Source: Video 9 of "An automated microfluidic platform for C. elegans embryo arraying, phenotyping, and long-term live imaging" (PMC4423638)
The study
The authors built a microfluidic chip that cultures C. elegans worms, catches their naturally laid embryos one by one in small incubators by passive flow, and images them over many hours. They use it to study embryo development, mitochondria and the mitochondrial unfolded protein response (UPRmt).

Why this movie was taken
It belongs to the UPRmt experiments. It shows one embryo of the isp-1(qm150);hsp-6::gfp strain, which carries a mutation in isp-1, used to try to provoke mitochondrial stress, and a reporter in which GFP is driven by the regulatory DNA of the mitochondrial chaperone gene hsp-6. Brightfield (grey) is merged with GFP (green); more GFP is read as more UPRmt activity. The embryo sits in a PMDS-walled (silicone) incubator under slow buffer flow. 63x NA 1.4 objective, single focal plane, one frame every 15 min; the printed clock runs from 00:00 to 17:15 hours. Chip typically at 25 °C. Scale bar 10 µm.

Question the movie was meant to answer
Does the hsp-6::gfp signal change while this mutant embryo develops, and if so, when and where?

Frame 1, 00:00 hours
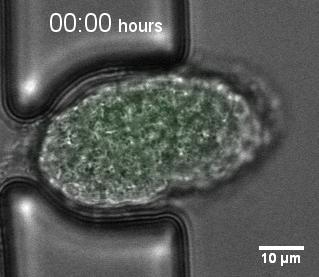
This embryo builds a first-stage larva inside a sealed eggshell, fuelled by maternal yolk and by mitochondria. isp-1 encodes the Rieske iron-sulphur protein of respiratory complex III. The qm150 allele slows electron transport and, in other studies, slows development too. When worm mitochondria struggle to import or fold proteins, the transcription factor ATFS-1 can move to the nucleus and induce chaperone genes, including hsp-6, the mitochondrial Hsp70. Here GFP reports the activity of hsp-6 regulatory DNA, not the chaperone itself or respiration. Because GFP must be made and mature, and then persists, it lags behind promoter activity. The movie asks when and in which tissues this response rises.

At the start, the embryo is past the early cleavages: no large blastomeres remain, and a compact, granular mass about 50 µm long fills most of the shell. A shallow notch along one side may be the beginning of the body's ventral bend, suggesting late gastrulation or the onset of elongation, but one focal plane cannot settle the stage. No folded worm is visible yet. The GFP-channel signal is weak and diffuse, strongest in the interior and faint at the rim. It could be low basal reporter expression, maternally supplied GFP or autofluorescence, so it serves as the baseline rather than evidence of UPRmt activation.

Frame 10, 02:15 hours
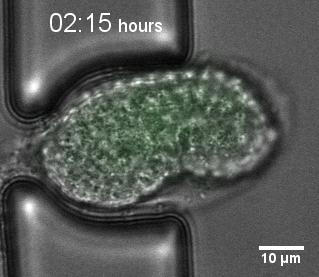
The embryo is only starting to bend, and its epidermis is probably just beginning to squeeze the body into a worm. For about the first 90 minutes its outline hardly changes. Between 01:30 and 02:15 the shallow ventral notch becomes a clearer dent between a broader lobe, probably the head, and a narrower one, probably the tail. This supports the earlier reading of the notch as the ventral bend, but the dent is too shallow for comma stage. In other studies, Rho-kinase-driven myosin contraction, mainly in the lateral seam cells, works with circumferential actin bundles to narrow the body (PMC6027879). The slow start may reflect epidermal enclosure, which these frames do not resolve, or the mutant's slow development.

GFP-channel signal is flat until about 01:15 and then begins a slow rise, about a fifth by 02:15, gathering slightly in the mid-body beside the cleft, probably in the gut primordium. The gain is small, and gut-granule autofluorescence or tissue compaction could explain it, so UPRmt induction is not yet established.

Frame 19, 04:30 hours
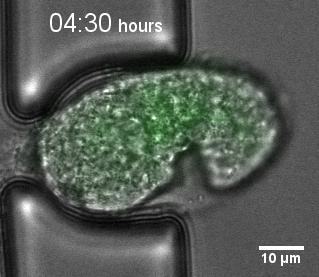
The embryo's epidermis is now bending and lengthening the body, carrying it to about comma stage, perhaps approaching 1.5-fold. From about 03:00 the ventral cleft opens steadily, and by 04:30 the tail is a blunt, narrower lobe pointing ventrally. The tail narrows as it extends, consistent with circumferential squeezing rather than growth. In the same study's wild-type embryo on this chip, the first bend leads to a folded, moving embryo in little more than an hour, so this pace is slow, as expected for isp-1, though one embryo of each cannot prove the cause.

The whole embryo's GFP-channel signal has about doubled since it was flat at 01:15. It strengthens in the mid-body from about 03:15 to 03:30 and persists, with a weaker extension into the tail, while the periphery stays dim. That is where a gut-specific reporter embryo from the same study lights up at this stage, so the gut primordium is likely. hsp-6 regulatory DNA is probably becoming active there, but gut-granule autofluorescence or normal intestinal differentiation could also contribute, so stress-driven UPRmt is not proven.

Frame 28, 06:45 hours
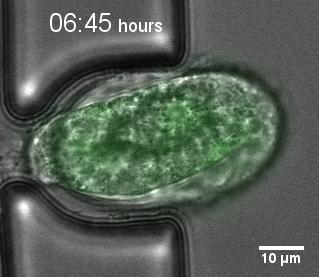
The embryo has passed from squeezing itself longer to probably moving with its own muscles. Between 04:30 and 05:30 the tail closes the ventral cleft and slides forward beneath the head, taking the body to roughly two-fold. Steady opening of the cleft at 03:00 to two-fold thus took about two and a half hours, against roughly an hour to an hour and a half in embryos without the mutation on the same chip, so early elongation as a whole looks slow. From 06:00 the body's internal pattern changes from one frame to the next: oblique dark folds cross it at 06:30 and are rearranged by 06:45. This suggests rolling inside the shell, though 15-minute sampling cannot show individual twitches. In other studies, muscle contraction is needed to elongate beyond two-fold (PMC6027879), pulling on epidermal hemidesmosomes.

Until 05:45 the GFP-channel signal stays concentrated in the posterior mid-body, strengthening the gut assignment, while head and tail remain dimmer. By 06:45 it looks broader because rolling brings different tissue into the single focal plane. The brightest spots fade meanwhile, yet the signal summed over the whole embryo still rises by about a half between 04:30 and 06:45, so reporter is accumulating even though no patch looks brighter. The cause of that rise is not shown.

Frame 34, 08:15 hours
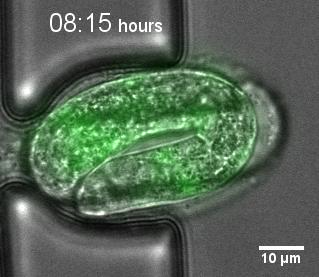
The embryo's body-wall muscles are now almost certainly driving it: the body adopts a new posture in nearly every frame while the eggshell stays in place, which strengthens the earlier inference of rolling. From 07:45 clear gaps separate folded stretches of body, and by 08:15 two limbs lie side by side, joined by a tight bend, with one blunt end in view. The embryo is evidently past two-fold and probably nearing three-fold, though one plane cannot trace its full length. In other studies, muscle pulling helps the epidermis lock in each gain in length.

The hsp-6::gfp signal grows steadily here rather than switching on: summed over the embryo it rises by about three quarters between 06:45 and 08:15. The brightest patches jump at 07:30, but the total then gains only about 15%, so much of that jump is gut coming into focus on top of a continuing rise. Signal fills long stretches of the body interior while the visible end stays dim, fitting the intestine. Its granular texture leaves room for gut-granule autofluorescence. In the same study, a reporter embryo without the isp-1 mutation shows only faint gut signal late in embryogenesis, which points away from gut maturation alone, if the two were displayed alike.

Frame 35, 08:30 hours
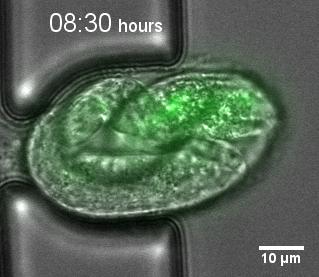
The embryo's body-wall muscles have completely refolded it within 15 minutes. The two side-by-side limbs have given way to at least three stretches of body: one long limb curving along one side of the shell, and two shorter profiles meeting at an oblique crease opposite it. The body also now reaches into the shell pole that stood empty at 08:15, so it is still sliding freely inside the shell. More folds in view fit a body nearing three-fold, but a posture change alone could also bring them into one plane.

The strongest hsp-6::gfp signal now lies in one granular segment near that pole, probably intestine, while the long limb is much dimmer. GFP usually persists for hours, so this redistribution most likely reflects the gut moving through the focal plane, not the promoter switching off. The weak haze elsewhere may be out-of-focus gut light or low expression in other tissues. This interval therefore supports tissue-restricted signal, but shows no clear further rise.

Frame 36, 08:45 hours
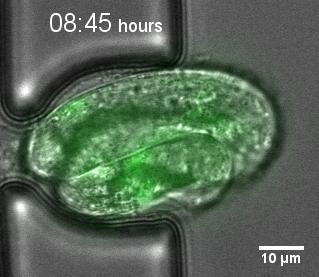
The embryo's body-wall muscles have refolded it again. The long limb that lay along one side of the shell at 08:30 is gone from there; a long stretch now arcs along the opposite side and bends around the outer pole. Beneath it, a sharp, smooth boundary marks where the epidermis of two neighbouring stretches presses together, and one of these ends in a rounded profile, either a body end or a bend leaving the focal plane. A softer dark band may mark another fold, so two or three stretches are stacked, consistent with a body nearing three-fold.

The hsp-6::gfp signal is now split into a bright short segment in the inner limb and weaker patches near both poles of the outer one. A single continuous gut weaving through the focal plane would probably look like this, though patchy expression between cells is possible. The signal's position has changed within 15 minutes without a clear overall gain, so this interval gives no evidence of further UPRmt induction.

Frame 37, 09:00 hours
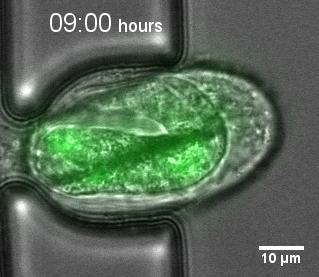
The embryo's body-wall muscles have again rearranged the whole body within 15 minutes, so vigorous movement continues. A broad granular stretch now fills the inner half of the shell and ends in a rounded bend, while a much dimmer stretch curves around the outer pole. Between folds lies a smooth, tapering profile with a sharp edge, about 20 µm long. Its lack of granules suggests fluid trapped in a wedge between folds, although a thin tail tip beyond the gut could look similar.

The hsp-6::gfp signal is now bright at both ends of the broad stretch and weaker between them, covering more area than at 08:45. Gut rolling into focus probably explains much of this, since the dim outer stretch still argues for tissue-restricted expression. The brightest patches may be slightly stronger and the whole-embryo signal is up by a little under a tenth, but one frame cannot separate reporter accumulation from posture; the gain would have to persist through further refolding to suggest continued promoter activity.

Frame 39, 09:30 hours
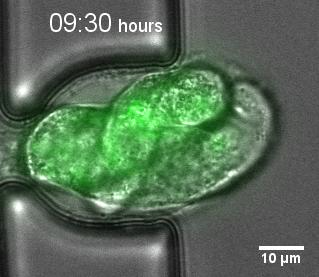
The embryo's body-wall muscles keep refolding it, and the gut now crosses the focal plane in several places. At 09:15 two main stretches lie side by side along an oblique seam. By 09:30 one stretch crosses over its neighbours and ends in a rounded profile, probably a bend leaving the focal plane. Clear fluid pockets open beside the body at the inner pole, so the worm still has room to slide inside the shell.

The hsp-6::gfp signal is strongest in the crossing stretch, whose coarse granules look like the yolk and gut granules of intestinal cells, while a narrow stretch curling around the outer pole stays nearly signal-free. Whole-embryo signal rises in both frames, by about a sixth over 30 minutes, and that sum depends much less on posture than any single patch. Reporter is therefore still accumulating in the gut. This says that hsp-6 regulatory DNA has been active, but not why: isp-1 stress and gut maturation could both drive it.

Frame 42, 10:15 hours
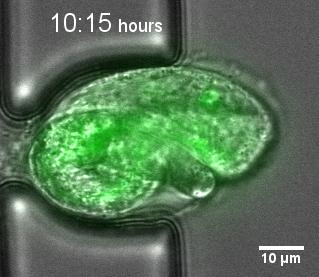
The embryo's body-wall muscles keep refolding it every 15 minutes, now bringing thin, gut-poor parts of the body into view. At 09:45 several stretches cross obliquely. By 10:00 a broad granular stretch, probably intestine, dominates, beside a round profile only about 6 µm across at the outer pole. By 10:15 a narrow rounded tip projects between two folds. Both slender profiles are nearly free of signal, fitting the tail beyond the gut, though neither can be followed back along the body. At 10:00 signal also fades toward the rounded end of a shorter limb, perhaps the head.

The hsp-6::gfp signal looks modest at 09:45, broad and bright at 10:00, and still strong in the inner folds at 10:15. Summed over the embryo it has grown by more than a quarter since 09:30 and is higher in every frame, so the dimmer look at 09:45 was posture and the gut's reporter pool is still growing. A compact bright spot in an otherwise dim stretch at 10:15 could be one strongly expressing cell or a grazing view of gut. The stress-versus-development question remains open.

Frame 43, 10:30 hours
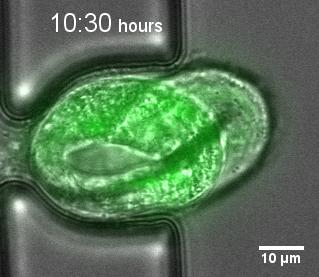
The embryo's body-wall muscles have refolded it again. Broad, coarsely granular stretches, probably intestine, now pack the inner two-thirds of the shell, while a finer-textured limb curls around the outer pole. Between the inner folds lies a smooth lens about 20 µm long and 6 to 7 µm wide that tapers to a point. Its lack of granules and its resemblance to the tapering profile at 09:00 and the clear pocket beside the shell at 10:15 suggest fluid trapped between folds, although a thin tail cannot be excluded.

The hsp-6::gfp signal is strong in the granular stretches on both sides of the lens and weak in the outer limb, which again favours gut-restricted expression. Signal also crosses the dark crease between folds, probably as out-of-focus light from gut above or below. The compact spot from 10:15 can no longer be identified, so it was probably a passing view. Bright gut through another posture supports a lasting reporter pool; the whole-embryo gain of a few per cent is too small to read on its own.

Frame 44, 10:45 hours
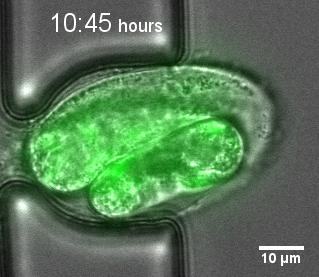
The embryo's body-wall muscles have refolded it once more. A long stretch now arcs from a broad, granular bend at the inner pole round to the outer pole. Tucked beneath it, a shorter limb shows two rounded ends, about 11 and 14 µm across, which are probably bends turning out of the focal plane rather than true body ends. Smooth, sharp epidermal borders separate the folds. The signal-poor lens from 10:30 is gone, and clear space now lies beside the body near the inner pole. Displaced fluid would fit, but a tail moving out of view would too.

The hsp-6::gfp signal is strong in the inner bend and both rounded profiles, while the arc fades toward the outer pole, again favouring a gut-restricted reporter. The brightest patch lies where the smaller profile meets its neighbours, so stacked gut probably adds light there. Whole-embryo signal is up by nearly a tenth on 10:30, continuing the climb, so reporter is still being added rather than merely kept; what drives hsp-6 regulatory DNA is not shown.

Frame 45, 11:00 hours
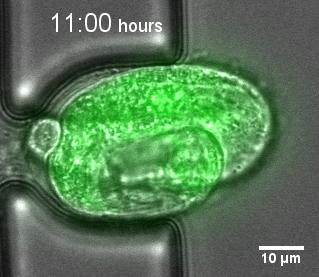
The embryo's body-wall muscles have refolded it again, and a long length of gut now probably lies within the focal plane. A broad, densely granular stretch runs from the outer pole along one side of the shell and turns at the inner pole, wrapping around a shorter limb with a rounded end. A separate profile about 7 µm across is pressed into the inner pole. Its granular interior shows that it is tissue rather than a fluid pocket, and its slenderness and near lack of signal fit the tail, like the small profile at 10:00, though its connection to the body is out of view.

The hsp-6::gfp signal is brighter and more continuous along the broad stretch than in the arc at 10:45, while the outer pole and the middle of the enclosed limb stay dim. This strengthens the case for gut-enriched reporter. Better alignment of gut with the focal plane explains the continuous band, but whole-embryo signal has also risen by nearly a tenth, so reporter is probably still accumulating. The frames do not show whether isp-1 stress or gut maturation is responsible.

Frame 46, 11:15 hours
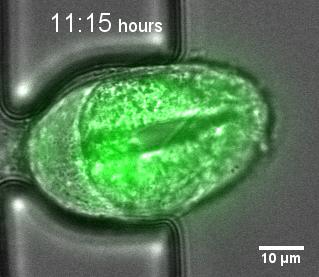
The embryo's body-wall muscles have refolded it again, swinging a different length of body across the inner pole. The slender profile pressed there at 11:00 has gone, as expected of a mobile tail, and a finely granular limb about 11 µm wide now fills that end. A smooth curved epidermal border separates it from two stretches lying side by side, which appear to join in a tight bend beside it. Between them, a smooth, granule-free wedge narrows toward the outer pole, probably fluid trapped in the fold, like the lens at 10:30.

The hsp-6::gfp signal is strongest at the bend and in the coarsely granular stretch beside it, probably gut, while the inner-pole limb is much dimmer and may be a gut-poor region such as the head. The bend's peak looks brighter than any patch at 11:00, but gut doubling back through the focal depth would add its light there. Modest further reporter accumulation is possible; a new UPRmt step is not shown.

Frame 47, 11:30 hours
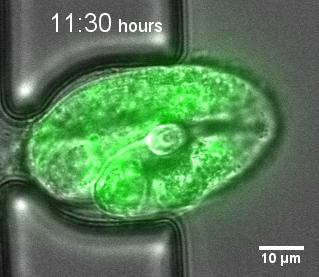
The embryo's body-wall muscles have refolded it again, apparently turning a slender part of the body end-on to the focal plane. A round profile about 8 µm across now sits between the folds, close to where the granule-free wedge lay at 11:15. Its sharp outer border and concentric inner rings look like epidermis around an internal tube. It is probably the tail cut across the hindgut, or the head tip cut across the mouth or anterior pharynx; optical rings from a rounded tip could add to the pattern. The wedge is gone, which fits displaced fluid, but its site now holds a slender body part, so a tail is harder to exclude there.

The hsp-6::gfp signal is weak in this profile but strong in a neighbouring rounded bend about 11 µm wide and in coarsely granular stretches, again favouring gut. The intense peak at 11:15 has not persisted, so overlapping gut probably made it. Whole-embryo signal nevertheless rises by just under a tenth, so the gut's reporter pool is still growing while its bright spots come and go with posture.

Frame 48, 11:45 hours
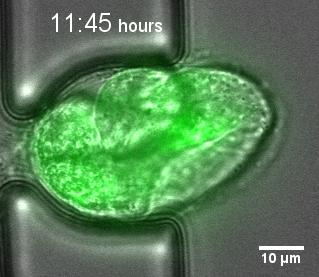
The embryo's body-wall muscles have refolded it again, carrying the slender ringed profile out of the focal plane. That fits a mobile body tip, but its loss does not tell us whether it was head or tail. A broad, coarsely granular bend, probably intestine, now fills the inner pole. A smooth epidermal border separates it from a rounded fold beside it. Clear space has opened at the shoulder between these folds and the shell, so fluid is still being displaced as the worm slides. Toward the outer pole, a finer-textured limb about 8 µm wide and 30 µm long lies along the shell, perhaps head or tail.

The hsp-6::gfp signal is weak in this limb but strong in the granular bend, again favouring gut. The brightest patch is smooth and blurred where folds meet, so it is probably out-of-focus light from gut above or below. Reporter persists through another posture, without clear evidence of further UPRmt induction.

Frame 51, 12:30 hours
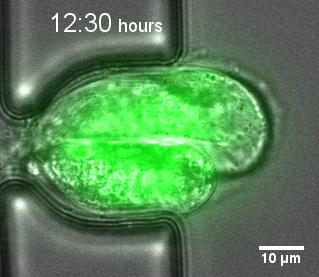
The embryo's body-wall muscles keep refolding it inside an eggshell that still holds its place. At 12:00 a granular stretch wraps around a rounded limb. At 12:15 a long, gut-like stretch runs from pole to pole beside a dimmer limb about 12 µm wide, whose finer texture and rounded end suggest the head. By 12:30 two stretches lie along a straight epidermal seam, with a deep notch between their rounded ends. The notch is in the worm's own outline: a faint shell edge still arches past it, where it has lain within about a micrometre since 09:30. The larva is therefore pulling away from the wall rather than bending it, and there is no sign yet that the shell is giving way.

The hsp-6::gfp signal is high at 12:15 and strongest at 12:30, while the outer-pole bend stays dim. Whole-embryo signal has grown by about a seventh since 11:45. Stacked gut sharpens the peaks, but the sum shows further reporter accumulation, mainly in the gut; isp-1 stress cannot be separated from gut maturation here.

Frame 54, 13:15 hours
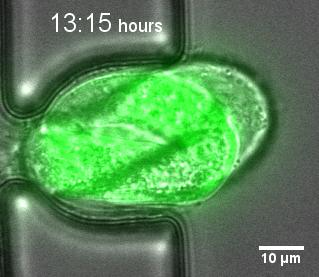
The embryo's body-wall muscles keep refolding it, and the indentations in its outline move with each posture. At 12:45 the outline is indented between two bends near the outer pole; by 13:00 the indentation lies on the opposite side. The faint outer shell edge on the channel-facing flank barely shifts through both frames, so these notches are gaps between the worm and its wall, like the cleft of the comma-stage embryo. Only at 13:15 is that flank nearly straight and drawn in by one to two micrometres. That could be the first slackening of the shell or simply the body pressing elsewhere. In other studies, a chitinase helps to degrade the eggshell's chitin (PMC8174485), but the worm remains coiled in place here.

At 12:45 a dim, finely textured limb curves around the inner pole to a rounded tip about 9 µm across, probably the head. The hsp-6::gfp signal is strong in the neighbouring gut-like limb, and by 13:15 fills most granular folds, while the outer-pole tissue stays dim. Whole-embryo signal gains about another tenth even though the brightest areas have reached the top of the display, so the gut is still accumulating reporter; isp-1 stress remains unproven as the cause.

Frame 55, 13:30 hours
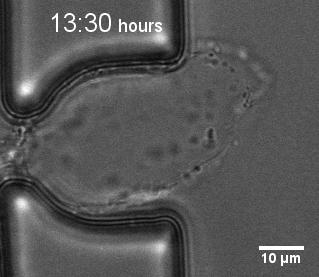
The larva has hatched: between 13:15 and 13:30 it left its eggshell and the field, leaving only a thin, slack envelope in the incubator. The escape itself fell between frames, so neither its route nor its duration can be read, though the irregular envelope facing the open channel makes that side a likely exit. The channel-facing flank now lies roughly 6 to 9 µm inside the line the shell held while occupied, so the wall has lost its stiffness or its support. In other studies, secreted enzymes weaken the shell and body movements then rupture it; this larva's vigorous muscles probably did the same, and buffer flow may have carried it away.

The hsp-6::gfp signal vanished with the worm, haze included, so it came from larval tissue rather than shell or incubator; this is loss of the animal, not UPRmt switching off. Hatching came about seven and a half hours after movement began. The same study's wild-type embryo on this chip took about four and a half, so late embryogenesis is slow too, consistent with isp-1, though that is one embryo of each. Whether stress alone drove the reporter's rise remains unresolved.

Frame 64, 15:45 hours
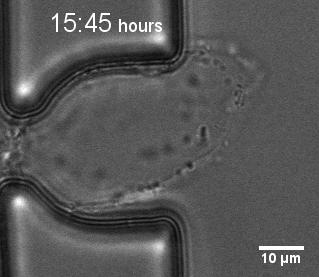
The larva does not return, and its discarded envelope stays nearly unchanged for over two hours. Within the envelope, the specks keep much the same arrangement, and nothing shows the repeated refolding that the worm's muscles produced. The slack wall settles inward by only a micrometre or two, probably pressed by the buffer flow rather than moved by anything alive.

The envelope's persistence suggests that hatching weakened and opened the shell without dissolving it completely. In other studies, the C. elegans eggshell is layered, with a vitelline layer, chitin and proteoglycans. Enzymes released by the larva may have digested only some of these layers before being diluted by the flow, though brightfield cannot show which remain.

No hsp-6::gfp signal reappears, supporting its origin in the larva's living tissue, probably mainly gut. With the animal gone, these frames say nothing about whether its UPRmt continued, rose or fell after hatching.

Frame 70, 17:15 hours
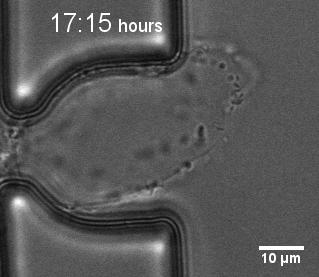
The discarded envelope stays in the incubator for the last 90 minutes, and the larva does not return. Most of the envelope's outline holds. Its channel-facing rim sags inward by about a micrometre, and a few specks along that rim become more distinct from about 16:30. The specks may be debris or bacteria caught from the flow, or residue brought into focus as the slack wall settles; nothing here suggests a living worm. Almost four hours after hatching, the shell remnant has still not dissolved, which fits limited digestion at hatching.

No hsp-6::gfp signal reappears, so the movie's answer rests on the embryo. Reporter was weak and flat until about 01:15, gathered in the probable gut primordium during early elongation, and then climbed steadily, doubling roughly every two and a half to three hours, to its highest level just before hatching. In the same study, a reporter embryo without the isp-1 mutation stays faint until it hatches. Other work finds the hsp-6 reporter raised in isp-1 larvae and dependent on ATFS-1 (PMC6298126). Both favour UPRmt over gut maturation alone, but matched imaging and an atfs-1 test in embryos are still needed.

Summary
A *C. elegans* embryo builds a larva inside its eggshell: the epidermis squeezes the body longer, muscle then helps elongate it, and the hatching larva breaks out. This isp-1 mutant carries a complex III defect. Mitochondrial trouble can activate ATFS-1, which induces hsp-6; GFP reports that regulatory DNA, with a delay.

At 00:00 the embryo was a compact mass with weak, diffuse signal. From about 03:00 its ventral cleft opened steadily; it was at comma stage or beyond by 04:30 and roughly two-fold by 05:30. Changes in internal pattern from 06:00 suggested muscle-driven rolling, and new postures in nearly every frame later confirmed vigorous movement. Signal began to rise from about 01:30, gathered in the probable gut primordium from about 03:15 to 03:30, and climbed steadily until hatching. The shell kept its position until at least 13:00. The larva left between 13:15 and 13:30, leaving a slack envelope that persisted to 17:15.

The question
The movie answers when and where, but not fully why. Summed over the embryo, the hsp-6::gfp signal is flat until about 01:15, then rises almost continuously, doubling roughly every two and a half to three hours until 11:30 and still climbing at 13:15, more than tenfold above the start on the display scale. There is no single switch-on: the jump in peak brightness at 07:30 and later bright spots mostly reflect gut entering focus or overlapping on top of that rise. The signal is strongest in coarsely granular stretches, probably intestine, while some finer-textured limbs stay dim, as at 10:30 and 11:45. The empty envelope at 17:15 shows only that the signal left with the larva. This movie alone cannot separate isp-1-induced UPRmt from gut maturation or autofluorescence. However, in the same study a reporter embryo without the isp-1 mutation stays faint over its last three and a half hours before hatching, while one with a neuronal cco-1 hairpin brightens about fivefold. If display settings match, stress is the better explanation for most of the rise.

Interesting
First, the reporter began rising more than four hours before movement, and it gained faster per hour between 09:30 and 11:30 than between 04:15 and 07:00. Muscle work therefore did not start the response, and hsp-6 regulatory DNA probably became more active as the gut matured rather than staying constant. Confidence is moderate, because display scaling may not be linear. Raw-intensity imaging of isp-1 embryos with and without atfs-1 would test it.

Second, the isp-1 embryo was slow both before and after movement began: about three hours from steady bending to movement, against a little over one in the wild-type embryo on this chip, then about seven and a half hours to hatching, against about four and a half. Limited respiration may slow the whole programme, early shape change perhaps most. Confidence is moderate, with one embryo of each. Timing many embryos of both genotypes with labelled epidermal junctions would test it.

Third, the shell edge stayed in place while the larva pulled away from it, was drawn in slightly at 13:15, and lay 6 to 9 µm further in after hatching. The wall may weaken only in the last minutes rather than gradually. Confidence is low, given 15-minute sampling. Faster imaging with labelled chitin and vitelline layers, plus gentle indentation, could time the change.

